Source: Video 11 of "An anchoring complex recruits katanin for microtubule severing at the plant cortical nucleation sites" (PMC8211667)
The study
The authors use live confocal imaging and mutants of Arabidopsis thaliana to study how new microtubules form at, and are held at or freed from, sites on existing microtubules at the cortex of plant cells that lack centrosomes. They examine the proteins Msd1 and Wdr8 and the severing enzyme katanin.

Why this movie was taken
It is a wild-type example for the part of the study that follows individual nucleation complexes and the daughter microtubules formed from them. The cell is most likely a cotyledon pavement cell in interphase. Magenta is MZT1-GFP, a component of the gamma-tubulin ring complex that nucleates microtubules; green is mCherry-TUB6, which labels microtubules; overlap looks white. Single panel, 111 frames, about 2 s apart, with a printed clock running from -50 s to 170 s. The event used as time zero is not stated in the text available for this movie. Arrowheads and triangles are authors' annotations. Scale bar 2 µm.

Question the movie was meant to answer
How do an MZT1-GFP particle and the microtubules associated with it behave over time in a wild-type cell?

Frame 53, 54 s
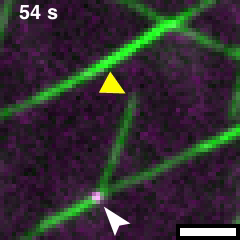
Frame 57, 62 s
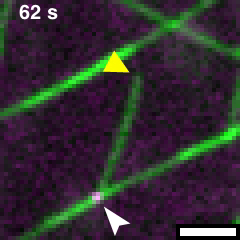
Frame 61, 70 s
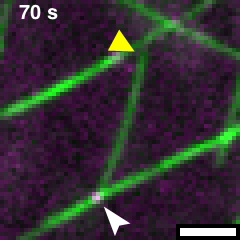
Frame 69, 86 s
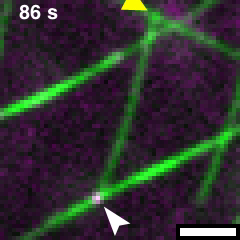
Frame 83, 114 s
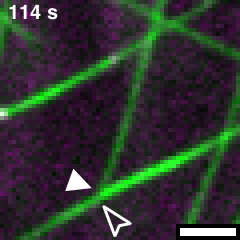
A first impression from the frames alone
A retreating polymer boundary stalls where MZT1 appears, then retreats again once MZT1 is lost. Seen: the brighter stretch loses polymer back from the crossing between about 56 and 70 s. MZT1 then appears at the boundary (70 s, frame 61) and fast retreat stops for about 80 s. After the last MZT1 trace fades (about 154 s), the bright polymer shortens by roughly 0.7 µm to a new crossover. Known: gamma-tubulin complexes cap the minus ends they nucleate; recapping of a pre-existing end in the plant cortex is not the standard picture. Inference: the complex may have protected or recapped an exposed end. Alternatives are a new parallel daughter starting there, or an older complex previously hidden by brighter polymer. The last retreat could also be severing at the new crossover.

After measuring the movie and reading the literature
Nucleation complex at stalled microtubule end; protection unproven
In one plant cell, one of two fast-shrinking microtubule back ends slowed close to when a nucleation complex appeared on it, but the other slowed with no visible complex, and the supposed final retreat was the loss of a different, newly made filament.

The key test fails first: of two fast-retreating ends in this bundle, one slowed with MZT1 and one slowed without it. A second needed test, whether MZT1 came before the stop, cannot be run, because the authors' triangle hides the site at 62-66 s. A third, release when MZT1 goes, came out against.

Along the upper bundle green comes in steps of about 53, 100 and 160 units, fitting one, two and three microtubules. Three plus ends grow in from the right, so the edges that later recede leftwards are rear, or minus, ends; this polarity is inferred. Two recede at about 54-68 s, at roughly 10-20 um/min. One stops at 4.5 um, where MZT1, absent at 58 s, is clear by 70 s. The other slows at about 2.6 um without MZT1.

The claimed second retreat is a different filament. At 116-118 s a third polymer starts beside the MZT1 and grows left at plus-end speed, most simply a parallel daughter about 48 s after MZT1 appeared. A crossover forms near 140 s, and at 152-154 s the daughter's 0.7 um base disappears, consistent with severing or release, though katanin was not imaged. The original end stays near 4.0 um. MZT1 had dimmed about 15 s earlier with no fast loss.

What remains is co-movement. This spot creeps about 0.3 um with the receding end, while other spots in the movie move at most 0.04 um. Of 31 MZT1 tracks of at least 60 s in five movies, three moved more than 0.25 um: this one, one that is haze, and one in a katanin mutant on a free filament end, moving outward. So moving spots are uncommon but not unique. The end's speed gives no support for slowing: -0.61 um/min at 80-100 s with MZT1 bright, overlapping MZT1-free ends at -0.77 and -0.51.

Purified human gamma-tubulin complexes cap existing minus ends for about a minute (PMC9930161), so recapping is plausible, but a true cap should hold the end still. The paper shows the spot in Fig. 2d at 100 s without comment; its supplementary figures on bundle-forming nucleation and release do not describe this. Five other movies gave no comparable event, a weak negative.

Verdict: arrival near a slowed end is real in one case, protection is untested, and release on MZT1 loss is wrong.

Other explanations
(a) gamma-TuRC recaps or protects the existing minus end, about 15%. Needed tests: order of arrival and stop (cannot be run, overlay); stopping only with MZT1 (came out against, 1 of 2); release on MZT1 loss (came out against). For: coincidence within about 0.2 um and 8 s; co-movement; purified human gamma-TuRC caps existing dynamic minus ends for about 1 min. Also against: a cap should hold the end still; a separate daughter is fired later.

(b) MZT1 only follows or rides a slowly shortening end, about 15%. For: co-movement. Against: one case; both could sit on one sliding filament. A stationary brightness trough argues weakly against sliding but may be pixel-grid pattern.

(c) New parallel daughter explains the 70 s boundary, under 5%: the left side was two units by 66 s and never fell to one.

(d) Older complex hidden by polymer, under 5%: the red channel is at background there up to 58 s.

(e) Artefact, under 5%: other spots in this movie move at most 0.04 um, and the MZT1-free three-unit segment keeps its level.

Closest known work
PMC9930161 (passages opened), the nearest: purified human gamma-TuRC binds pre-existing dynamic minus ends for about 1 min, suppressing growth and shrinkage; it cites Wiese and Zheng 2000 for binding free minus ends. Same: complex at an existing end for about 70 s. Differs: in vitro, isolated filaments, true arrest; bundles were excluded. Left as new: one in vivo plant example of a complex creeping with a receding end, effect unproven.
PMC8211667 (source, opened): bundle-forming nucleation, slow minus ends, crossover severing; no complex moving with a rear end.
PMC10756542 (passages opened): reviews SPIRAL2 as the plant protein stabilising severed minus ends, a candidate for slowing either end; not imaged here.
PMC10940162 and PMC7280788 (search openings only): release from gamma-TuRC, and capping of the ends it nucleates, in vitro.

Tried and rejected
Retreat after MZT1 loss as the same end (two-unit level persists after 154 s). Hidden older MZT1. New daughter at 70 s as the source of the boundary. Stage drift as the cause of MZT1 movement. MZT1 slowing the end: dropped, because the rate at 80-100 s with MZT1 bright (-0.61) overlaps MZT1-free ends. MZT1 movement as unique: narrowed, because a ktn1 spot on a free filament end also shifted 0.30 um; short tracks under 60 s often show larger shifts, many faint. Sliding: no speckle shift, but pixel-grid pattern makes this weak. Early Movie 12 tracking slid along the filament and was not used. Ordering of arrival and stop: not resolvable.

